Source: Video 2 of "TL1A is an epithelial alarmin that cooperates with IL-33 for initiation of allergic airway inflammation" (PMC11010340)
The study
The authors ask how the cytokines IL-33 and TL1A act on lung ILC2s, in culture and in mice, and what part these cells play in allergic airway inflammation.

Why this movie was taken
To watch endogenous IL-9-expressing cells in the lung of living, anaesthetised, ventilated INFER IL-9-eGFP reporter mice, by multiphoton microscopy through a thoracic window. Mice had six daily i.p. injections of IL-33 to expand ILC2s, then one intranasal dose of IL-33 plus TL1A; imaging was 16–18 h after that dose. Green: eGFP, reporting IL-9 expression (the authors call these cells ILC2s). Red: Evans Blue, blood vessels. Blue: second harmonic signal, collagen fibres. Methods give one image per minute for 120 min; playback speed 600. Clock in h:min:s; scale bar 20 µm in the last frame. The first frame is a dark fade-in and appears to show a different field from the last, so the file may join several clips (unsure).

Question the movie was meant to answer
How do the green cells behave over time, in shape and position, relative to vessels and collagen?

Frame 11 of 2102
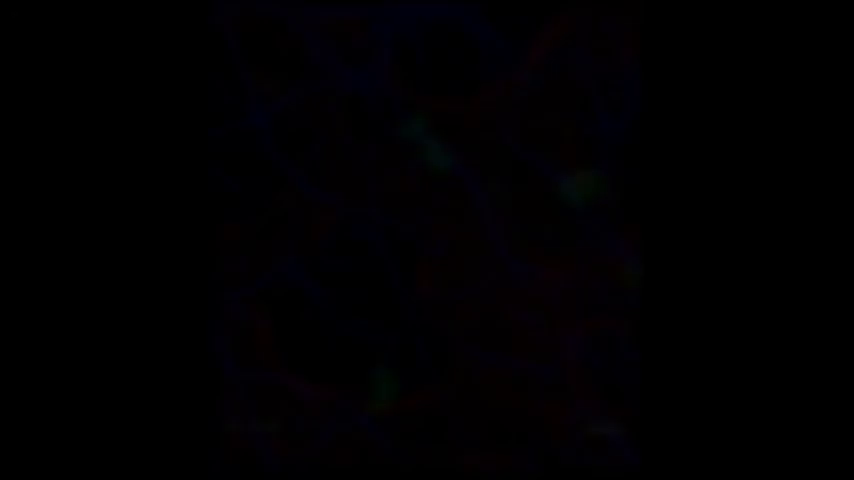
ILC2s are tissue-resident lymphocytes without antigen receptors. In mouse lung they are known to sit mainly in the collagen-rich cuffs around airways and larger vessels, where they respond to epithelial and stromal cytokines. IL-33 signals through ST2 and TL1A through DR3, and other work shows that together they drive ILC2s to make type 2 cytokines, including IL-9, which can feed back on ILC2s to support their survival. Here, repeated IL-33 has expanded the ILC2 pool, and an airway dose of IL-33 plus TL1A was given 16–18 h ago. eGFP reports that a cell has switched on IL-9; it does not show secretion, and it cannot by itself prove ILC2 identity.

The movie asks whether such activated cells stay put or patrol along collagen and vessels. At the start a few scattered cells already express IL-9. One elongated cell, or two touching, lies along a collagen strand; another one or two form a rounder body beside collagen; and a third borders a dark, probably air-filled space close to an Evans Blue-labelled vessel. The elongated shape would fit a cell crawling along a fibre, but one still image cannot show movement, and the fade-in hides fine protrusions and true reporter brightness.

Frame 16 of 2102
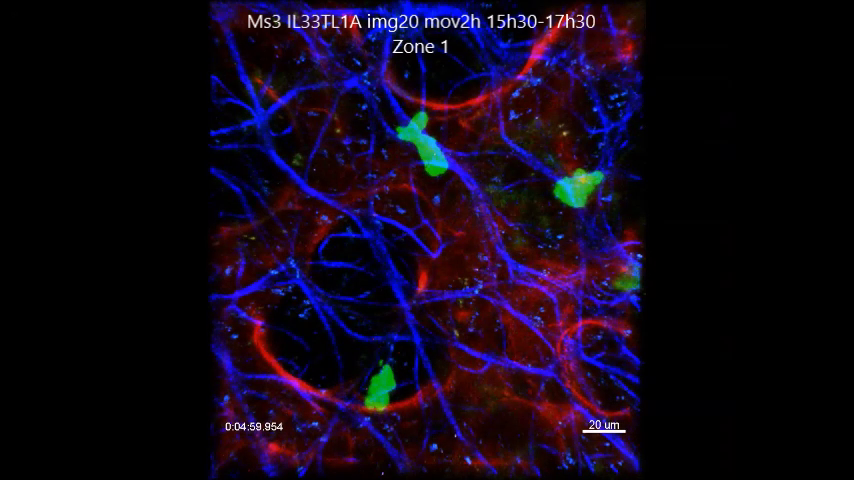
The IL-9-expressing cells are sitting in what looks like subpleural alveolar tissue. Evans Blue-lined vessels curve around dark, probably air-filled alveoli, and collagen fibres cross between them, so this is probably not the airway cuff where lung ILC2s are known to concentrate. The cells did not visibly move, and the eGFP rise is the fade-in, not new IL-9 induction.

Their outlines are now clear and irregular. The elongated body follows a thick collagen bundle for about 30 µm and forks at one end. That is long for a lymphocyte, so it is either a stretched cell with protrusions or two cells touching. A lobed body sits where a fibre ends, a tapered cell extends from a vessel-lined alveolar rim, and a fainter fourth lies at the field edge. Such shapes suggest amoeboid, actin-driven activity, with collagen as a possible track, but overlap in projection does not prove contact.

Diffuse Evans Blue between alveoli could be capillaries or leaked dye.

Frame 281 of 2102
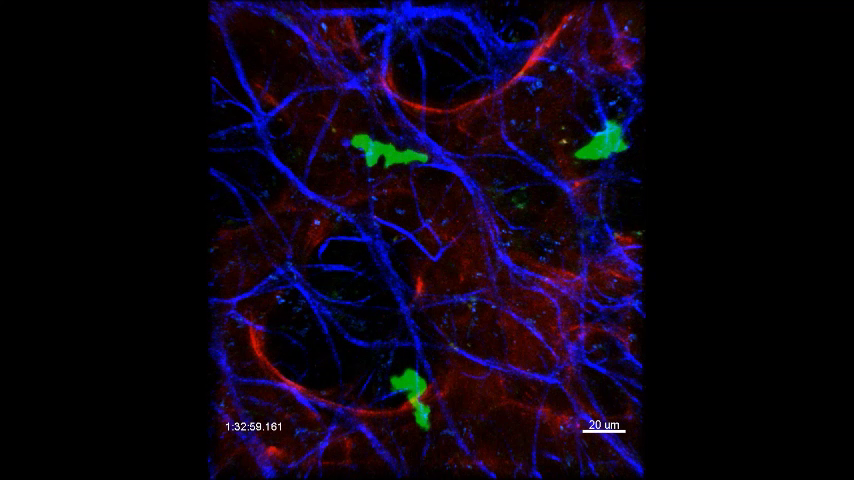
The IL-9-expressing cells are crawling within a local patch, changing shape constantly but travelling little, as if searching nearby tissue. Over 88 minutes three cells each end about 15–25 µm from where they began, while the collagen and vessels around them hold still, so this is cell movement and not tissue drift.

The long cell shortens into a compact body on its bundle, then bends into a hook and stretches out to the side, leaving most of the bundle. Its neighbour briefly pulls into two lobes joined by a thin bridge, rounds up without dividing, and makes most of its net move in the last half hour. The alveolar cell wanders, then lies across the vessel-lined rim with a narrowed waist. It may be squeezing past a vessel, but the projection cannot show whether it crosses above, below or through.

Such cycles suggest actin protrusion and myosin contraction, with collagen as an optional foothold. Each staying one body makes my earlier touching-pair idea less likely.

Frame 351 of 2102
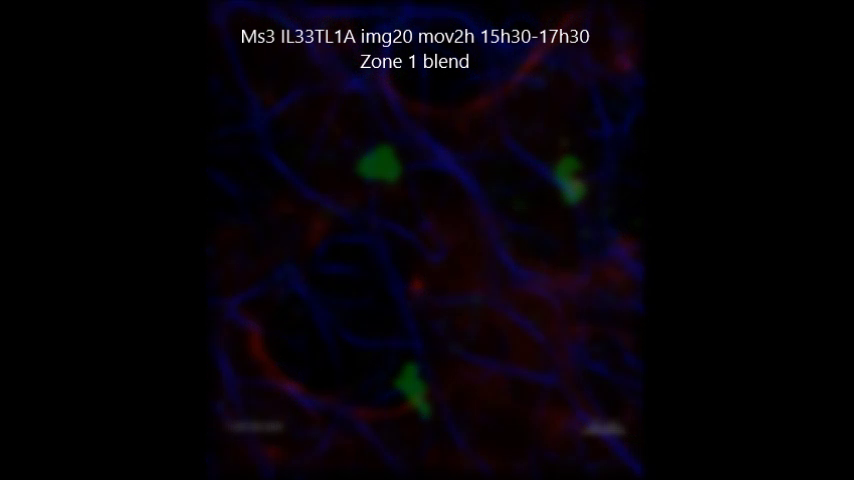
The IL-9-expressing cells keep patrolling locally, and each now uses a different mode of movement. The long cell pulls its roughly 35 µm body in within four minutes, a speed that suggests actomyosin contraction. It then curls into a cup whose arms close to a ring around a small unlabelled gap, and ends as a compact body only about 7 µm away. It may be bending around another cell or a matrix strut, but projection cannot tell.

Its neighbour travels furthest, roughly 20 µm in about 12 minutes. It stalls for several minutes at a collagen fibre beside an Evans Blue-bright spot, then bends over that spot, perhaps held by adhesion or local cues.

The alveolar cell withdraws from the vessel-lined rim, lingers on the airspace side, then extends back toward the rim. This weakens my earlier squeezing-past idea and fits probing better.

The closing dimness is the clip's fade, not reporter loss. Vessels and collagen barely shift throughout.

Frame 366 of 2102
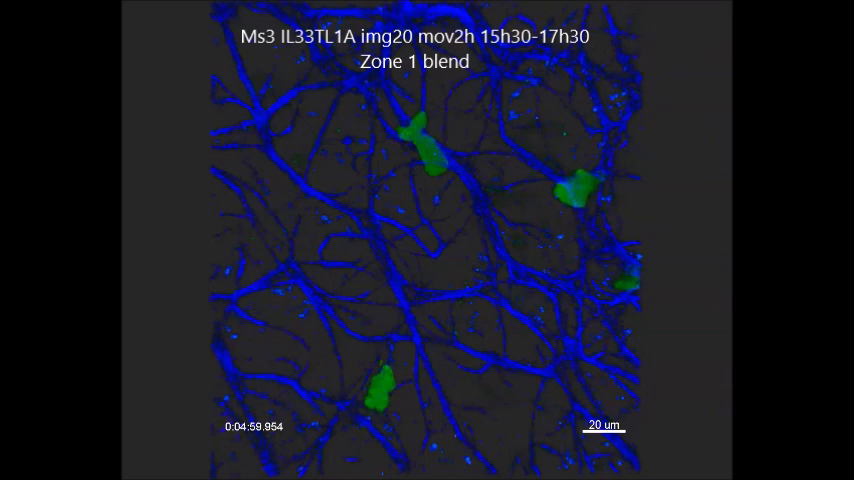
The IL-9-expressing cells have not jumped back. The recording appears to restart, with the clock near 5 minutes and the same cells at their early positions, now rendered without Evans Blue, so this interval shows no new movement and no loss of vessels.

What it adds is the scaffold. The collagen forms a branched mesh of thick bundles and fine side fibres, probably the elastic-collagen support of subpleural alveoli, so a crawling cell has fibres within a cell length almost everywhere. The long cell, about 30 µm, follows a thick bundle and forks near a branch, perhaps testing two routes. Its neighbour sits where several fibres meet, not at a fibre's end as I first wrote, with collagen signal crossing its body, which suggests partial entanglement. The alveolar cell lies mostly in a gap, its tip toward a fine strand, so collagen contact looks optional. Rendering can imply contact that is not there.

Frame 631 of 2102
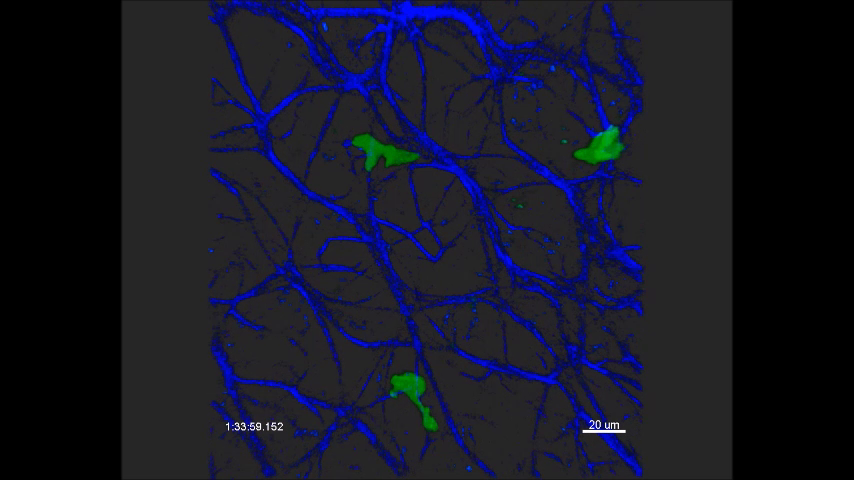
The IL-9-expressing cells treat collagen as an optional foothold. This replay of the same 89 minutes, without Evans Blue, shows how they meet the mesh. The long cell stays stretched along its thick bundle for about half an hour, gathers into a compact body, then bends off sideways into a gap. It ends three-pronged, one tip still at the bundle, perhaps a remaining adhesion.

Its neighbour lingers around a fibre junction, repeatedly stretching and rounding, then shifts about 20–25 µm from its start to a nearby fibre. That weakens my entanglement idea. The alveolar cell drifts through open mesh and finally extends a thin neck with a bulbous tip. No thick bundle crosses the neck, so collagen constriction is unlikely; a probing protrusion fits better.

The fourth cell shrinks at the field edge on one side of a thick bundle by about 0:50. From about 0:55 a reporter-bright body appears on the bundle's other side, roughly 14 µm away, and is out of view by 1:15. It is probably the same cell slipping past the bundle at the edge before leaving, although a second cell entering would look similar. The mesh keeps its layout, so the cells pass through without visibly remodelling it.

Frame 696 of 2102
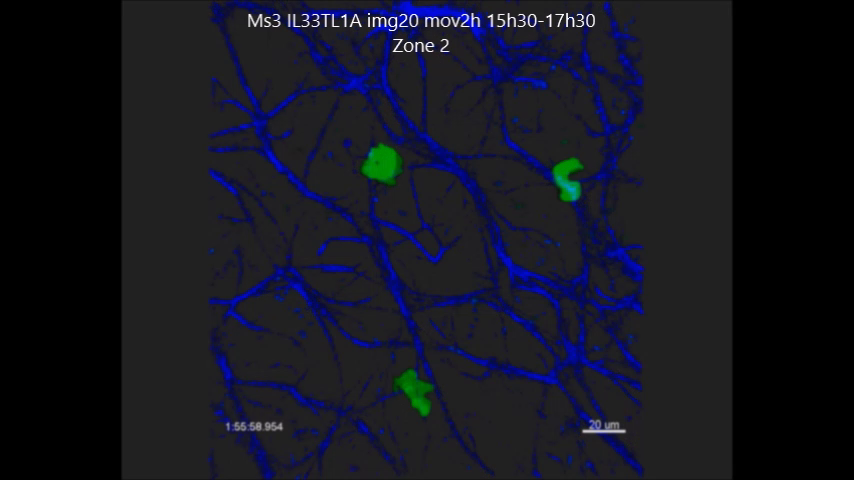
The IL-9-expressing cells keep probing in place between bouts of crawling. This replay of about 1:34–1:56, without Evans Blue, shows what collagen contributes. The long cell gathers, curls into a cup and closes around a small gap before filling out into a compact body. No thick bundle runs through that gap, which weakens my matrix-strut idea; an unlabelled cell or a simple fold of its own body remains possible.

Its neighbour leaves its fibre mainly between 1:37 and 1:45, stalls with one end on a thick bundle, then bends until half its body overlaps that bundle. It may be gripping collagen and turning along it. The alveolar cell withdraws its bulbous neck within three minutes and later extends again in the same direction, supporting probing.

A faint body, cut off by the field edge near a fibre junction, appears at about 1:43 and is gone by about 1:49, perhaps a passing cell. The mesh keeps its layout.

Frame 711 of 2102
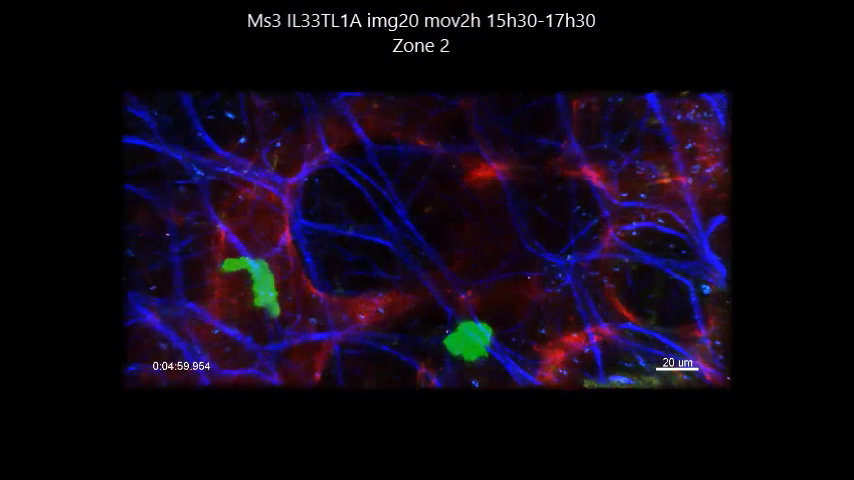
The IL-9-expressing cells now shown are probably different ones. The clock restarts within the first 5 minutes and the collagen and vessel layout does not match the earlier mesh, so the switch is not movement and no third cell has been lost.

This patch shows the alveolar walls more clearly. Evans Blue-labelled vessels and hazy septal signal surround dark, roughly 50–60 µm spaces that fit air-filled alveoli, with collagen along their rims and across them. One cell lies bent in an Evans Blue-rich septum, touching a fine fibre at its elbow. It seems to have extended an arm of about 10 µm within a few minutes, probably by actin-driven protrusion, though the fade-in could have hidden a thin arm already there.

The other cell stays rounded where a thick bundle meets the alveolar rim, overlapping the fibres. At about 20 µm it is broad for a lymphocyte; a spread cell, two touching cells or rendering could explain that.

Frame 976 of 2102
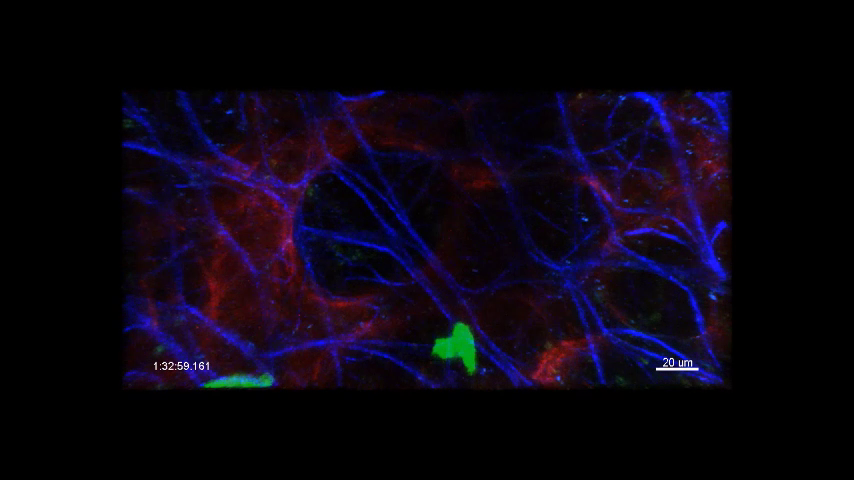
The two IL-9-expressing cells now diverge: one moves from local probing to directed crawling, while the other ranges off its bundle and comes back. The septal cell first stretches to about 45 µm, roughly parallel to a fine fibre, its middle shifting nearly 20 µm away from the airspace. It then pulls into a compact body by about 0:28 and edges to the vessel-lined alveolar rim, only about 15 µm from its start at one hour. From there it covers roughly 36 µm in 16 minutes, a little over 2 µm/min. At 1:19 it has a broad body and a thin trailing neck ending in a small bulb. The neck lies where a collagen bundle crosses, so the cell may be squeezing past the fibre while its rear lags; projection cannot prove contact. By 1:33 what is probably the same cell lies against the field edge, cut off there.

Its neighbour extends along the thick bundle, arches and spreads several points while drifting off it, about 20 µm away by 1:28. It then swings back about 12 µm in four minutes and ends three-lobed, only about 8 µm from where it began. Its small net displacement therefore hides a round trip. A local cue could draw it back, but nothing here reports one. It remains one body, making two touching cells less likely.

The mesh keeps its layout, and the dimmer Evans Blue does not show vessel loss.

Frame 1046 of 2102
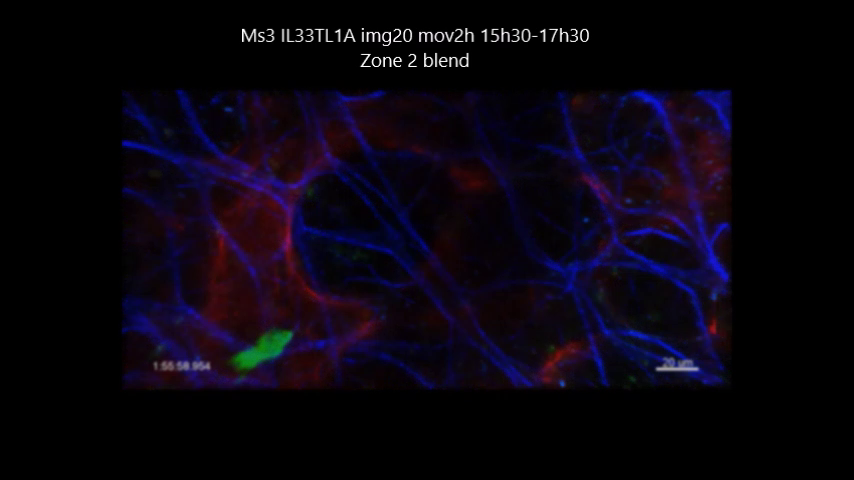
Both IL-9-expressing cells are now crawling. From about 1:33 the three-lobed cell gathers into a compact body and slides onto the thick collagen bundle, moving about 18 µm in 8 minutes. That is a little over 2 µm/min, close to the septal cell's earlier run. By 1:44 the field edge cuts it off. Its last visible piece lies roughly 10 µm to one side of the bundle, and by 1:52 it is gone, so it probably let go of the bundle and crawled out of view rather than lost its reporter.

The edge cell, probably the same septal cell, appears briefly as two pieces, likely one body partly out of view, and dwindles to a sliver by 1:45. From about 1:47 it turns back in. It stretches to about 30 µm, pointing toward the alveolar rim and across the nearby thick bundle instead of along it. Collagen therefore seems an optional guide. The mesh keeps its layout, and the "Zone 2" label supports these being different cells from the first patch.

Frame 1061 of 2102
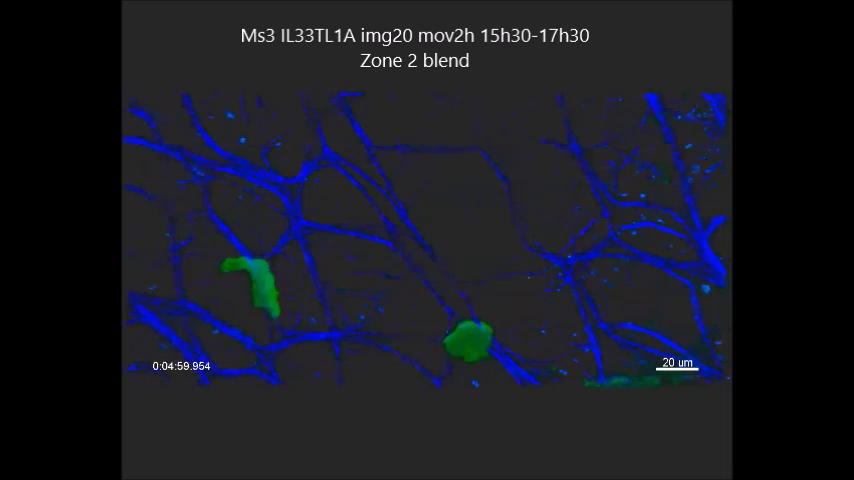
The IL-9-expressing cells have not reversed course: the clock is back near 5 minutes, so this replays Zone 2 without Evans Blue, and the departed neighbour's return is not re-entry.

The replay shows what each cell had to grip before its later run. The septal cell has its elbow where two fine fibres meet, with collagen signal showing through the bend. Its body points down toward a faint strand that seems to continue to the next bundle, while its arm reaches into open mesh. The cell is probably holding one route while probing another. The arm changes little once the clip has brightened, so any rapid extension was over before about 4 minutes.

The rounded neighbour covers the place where thinner strands join the thick bundle it later slides onto, so it began on that track. A faint reporter band at the field edge could be a cell partly in view or background.

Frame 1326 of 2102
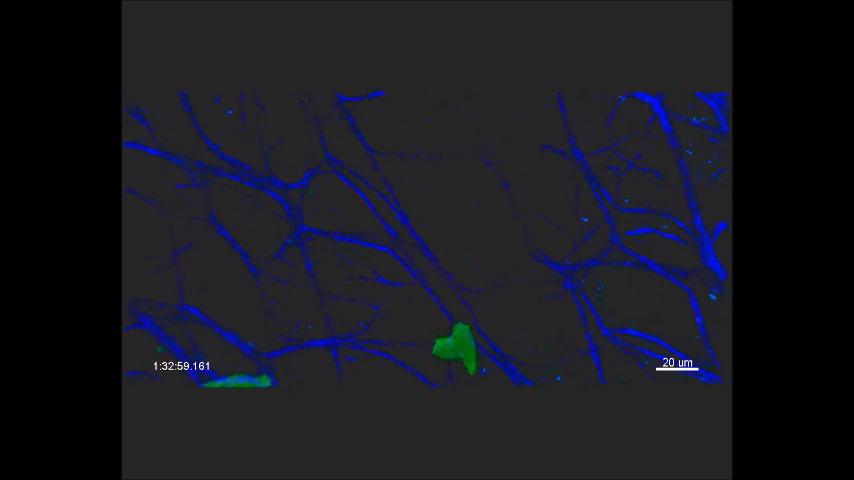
The IL-9-expressing cells use collagen by touching, releasing and sometimes returning to it. This replay of Zone 2, again without Evans Blue, shows their contacts. The septal cell first straightens and stretches out roughly parallel to a fine fibre until about 0:19, then pulls in and gathers at its fibre junction by about 0:24. It stays compact there for some 20 minutes, sends a lobe up a fine fibre, then by 1:04 leans its tip toward the next strand. Its fast run instead takes it down across a thick bundle, with its neck where the bundle lies. That fits squeezing past, though overlap in depth remains possible.

The neighbour stretches along its bundle, then shifts off it into open mesh, about 12 µm away by 1:19 and about 20 µm by 1:28, and is back at the bundle's edge by 1:33. It is probably sampling nearby tissue between contacts.

The faint edge band fades over an hour, with no crawling cell resolved. Thin strands fade while others appear, probably a slow focal shift rather than remodelling; thick bundles keep their layout.

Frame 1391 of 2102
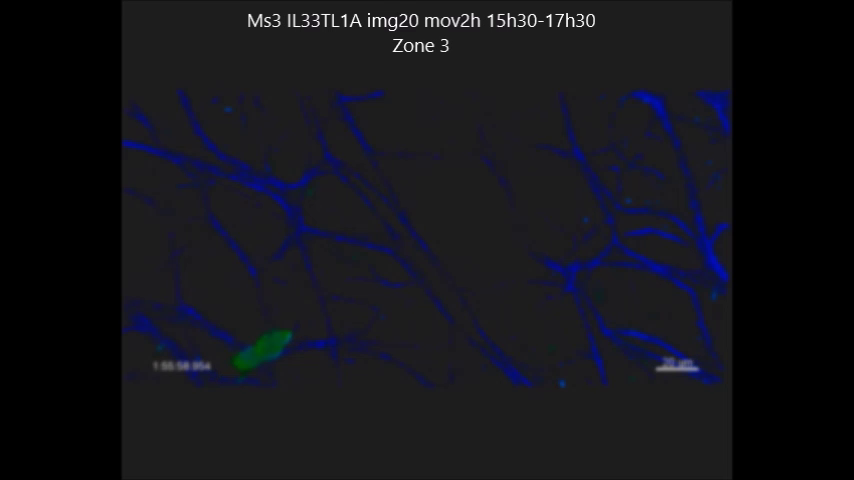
The IL-9-expressing cells use collagen at some steps and not at others. This replay of Zone 2 from 1:33, without Evans Blue, shows the neighbour beside the thick bundle pulling in its lobes and moving onto it, then sliding along it until about 1:41. Its body next hangs off one flank with only its upper side overlapping collagen, and its last visible piece at 1:48 is roughly 10 µm off the bundle. It therefore probably let go and left beside the bundle, not along it.

The septal cell dwindles to a sliver at the field edge by 1:45, re-enters as a rounded body by 1:52, then stretches to about 30 µm and moves roughly 10 µm in four minutes. It lies across the bundle it passed on its way out, near a side strand, so it is probably searching the same patch again. The mesh keeps its layout, and the dimming is the fade to Zone 3.

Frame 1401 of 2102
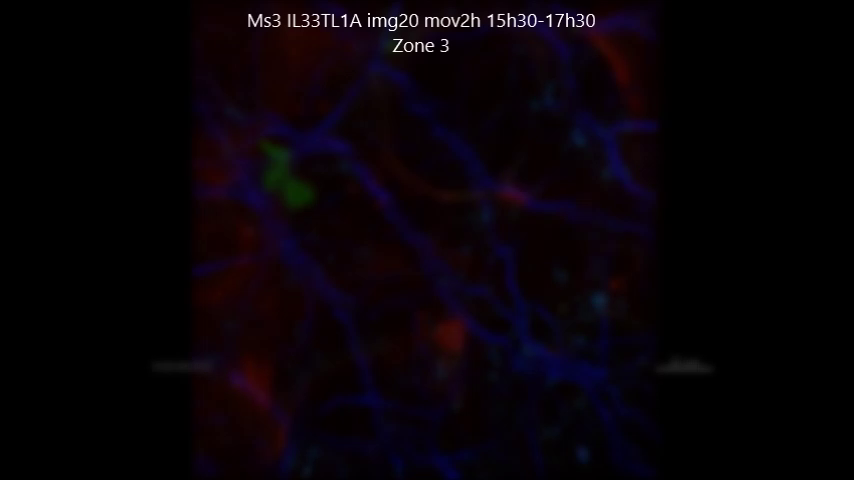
The IL-9-expressing cell now in view is probably a different one, because the label has changed to Zone 3 and its collagen and vessel layout does not match Zone 2. The switch therefore shows no movement, and the septal cell has not been lost.

This cell sits in the crook where thick collagen bundles meet and diverge. Its narrow end lies close to the junction, while a rounder lobe, set off by a slight waist, reaches into the open tissue between bundles. It could be holding fibres at one end while probing with the other, but two touching cells would look similar, and a still view gives no direction. It is about 30 µm long if the blurred scale bar is again 20 µm.

Evans Blue marks a thin curved vessel, compact patches and diffuse areas, perhaps capillaries or leaked dye. Faint specks, weaker than the reporter cell, may be autofluorescent cells such as macrophages or background. The fade-in hides fine protrusions and true brightness.

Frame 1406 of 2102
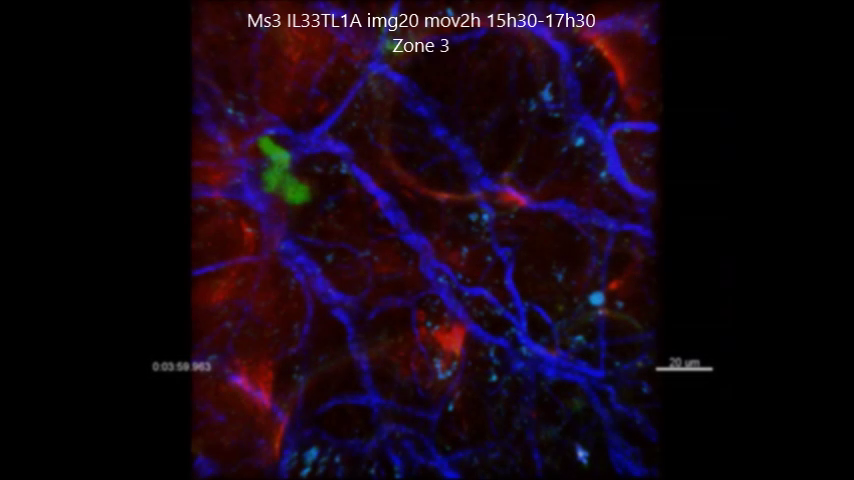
The IL-9-expressing cell has not visibly travelled in these first four minutes, and its apparent rise in eGFP is the fade-in rather than new IL-9 expression. The legible 20 µm bar confirms that it is nearly 30 µm long. It looks knobbly, with a narrow end tucked under a collagen arch at the bundle junction, a middle part beside the thick bundle and a blunt lobe in the gap between bundles. That fits a lymphocyte lodged in a fibre crook while probing open tissue, although two touching cells remain possible.

Thin curved Evans Blue and collagen outlines bound a dark space about 50 µm wide, probably an alveolus, so this is again alveolar tissue. Most of the faint specks are only 1–3 µm across, too small for whole cells; I should have suggested autofluorescent granules, perhaps inside macrophages, or debris. One round body is about 5 µm. A faint reporter patch near another collagen junction, partly hidden by the label, could be a second cell.

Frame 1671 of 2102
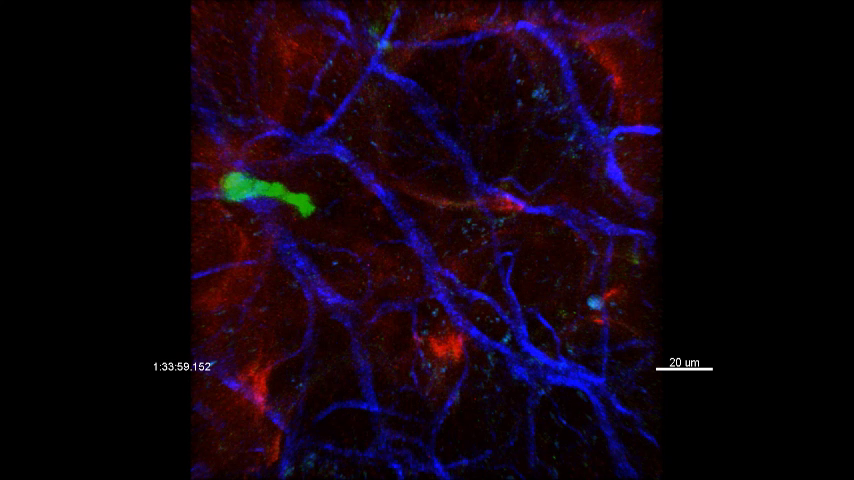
The IL-9-expressing cell works one fibre crook for 90 minutes, moving back and forth instead of travelling on. Its middle ends only about 8–10 µm from its start, yet it seldom stays put. By 0:11 it has climbed onto the collagen arch, and at 0:19 it is bent over it with one lobe hanging into the gap. It then drops about 20 µm in eight minutes into the gap, rounds up there, and by 0:35 sits on the thick bundle. From then on it swings between bundle and arch, crosswise at some moments and three-pointed at others. By 1:34 a rounded body overlaps the bundle while a narrow arm of about 20 µm reaches back into the gap, near where the first lobe lay.

The cell probably grips and releases different fibres, with actin-driven protrusion and myosin contraction carrying it between them. Its minutes in the gap, where no thick fibre is visible, suggest that it does not need a steady hold on collagen. A local cue could keep it nearby, though nothing here reports one and projection cannot prove contact. Staying one body makes two touching cells less likely. The faint reporter patch at the other junction brightens and dims but stays put, so it is more likely background than a crawling cell.

